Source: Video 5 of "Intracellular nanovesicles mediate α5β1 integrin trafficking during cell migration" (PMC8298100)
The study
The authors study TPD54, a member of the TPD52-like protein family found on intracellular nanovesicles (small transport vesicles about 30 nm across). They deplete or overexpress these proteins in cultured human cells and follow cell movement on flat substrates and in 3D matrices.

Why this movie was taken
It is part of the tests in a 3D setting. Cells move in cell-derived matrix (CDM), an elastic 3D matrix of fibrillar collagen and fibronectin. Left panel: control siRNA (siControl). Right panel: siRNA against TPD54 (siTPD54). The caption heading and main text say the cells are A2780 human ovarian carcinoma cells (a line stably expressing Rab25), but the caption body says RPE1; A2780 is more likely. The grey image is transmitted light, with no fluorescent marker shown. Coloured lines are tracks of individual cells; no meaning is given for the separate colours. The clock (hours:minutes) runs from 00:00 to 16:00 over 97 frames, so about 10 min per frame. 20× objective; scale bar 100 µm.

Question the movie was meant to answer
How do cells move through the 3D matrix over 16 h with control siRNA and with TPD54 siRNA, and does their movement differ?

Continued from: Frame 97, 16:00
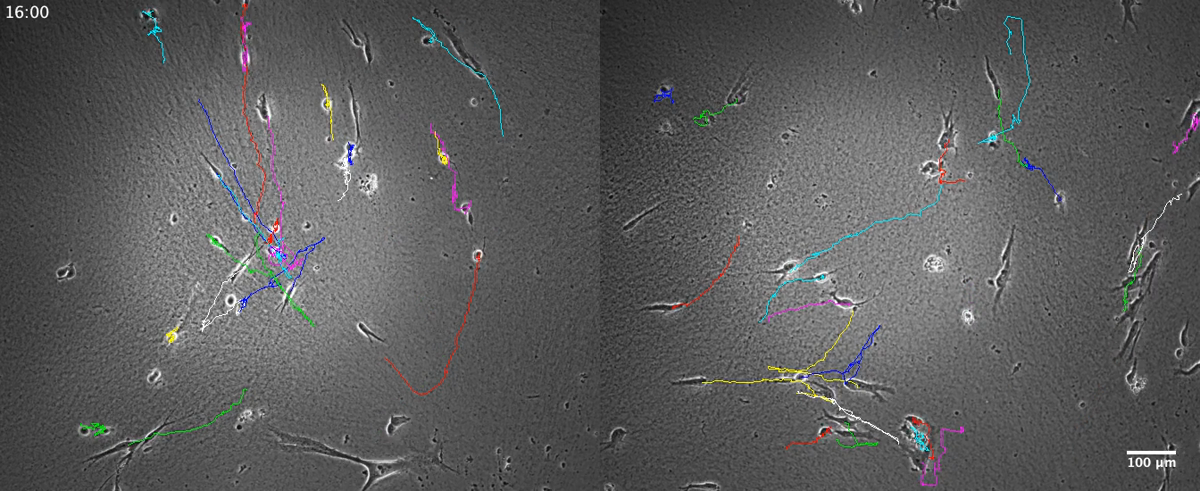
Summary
Ovarian carcinoma cells (probably A2780-Rab25) crawl through the matrix by extending a process, gripping fibres, pulling the body forward and releasing the rear. From 00:00, cells in both conditions are elongated. By 01:20 both populations migrate, and the fastest control cells approach 1 µm/min.

Polarity is repeatedly lost and rebuilt. Control cells leave a small cluster by 02:50, one doubles back from about 05:10, others converge by 07:30, and cells disperse again from 10:40 to 15:50. Two control cells that met by 04:20 have separated by 06:00, so contact is reversible. Crawling alternates with division: rounded control cells split by 01:40 and 03:20, and depleted cells by 03:10, 04:50 and 08:00. Two control cells instead break into granular masses (08:10 and 12:50), probably dying, as may a depleted one.

TPD54-depleted cells protrude, turn and make fast runs, notably at 09:00 and 12:20, while others barely travel. Integrin adhesion, actomyosin force and nanovesicle traffic are inferred from other work; none is labelled here.

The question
The movie answers this partly. Cells with either siRNA elongate, crawl singly, pause, reverse and divide. The typical tracked cell gets equally far: about 50–55 µm by 04:20 and 115–120 µm by 16:00 in both conditions. The difference is in the longest runs and early pace. By 06:00 seven control cells but one depleted cell were over 150 µm from their start, and over the first three hours the coloured paths grew roughly a third more slowly after depletion. From about 09:00 growth was similar, and some depleted cells kept pace with the fastest controls. A modest reduction in speed or sustained runs is possible, but the ranges overlap. One field per condition, lost tracks and mitotic pauses prevent a conclusion without measured speed and persistence from many cells, and nothing here shows the molecular cause.

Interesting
1. Control cells return to the cluster and leave it again, one retracing its own path (05:10–07:30). They may reuse fibres or trails they remodelled. The retracing is clear; the cause is uncertain. Image labelled collagen and fibronectin, and test whether later cells prefer used tracks over chance.

2. TPD54-depleted cells differ greatly: a few travel several hundred µm while neighbours stay local (16:00). Residual TPD54 or compensation by related TPD52-family proteins could explain this, but controls vary too, so confidence is low. Stain tracked cells for TPD54 and its relatives, compare knockout cells, and deplete several members together.

3. One large, untracked control cell stays in place with several processes, its span growing from roughly 225 µm to about 400 µm by 13:50. It could be a surviving matrix-producing fibroblast or a giant polyploid carcinoma cell. The size and lack of travel are clear; identity is a guess. Test with fibroblast and carcinoma markers and DNA content.

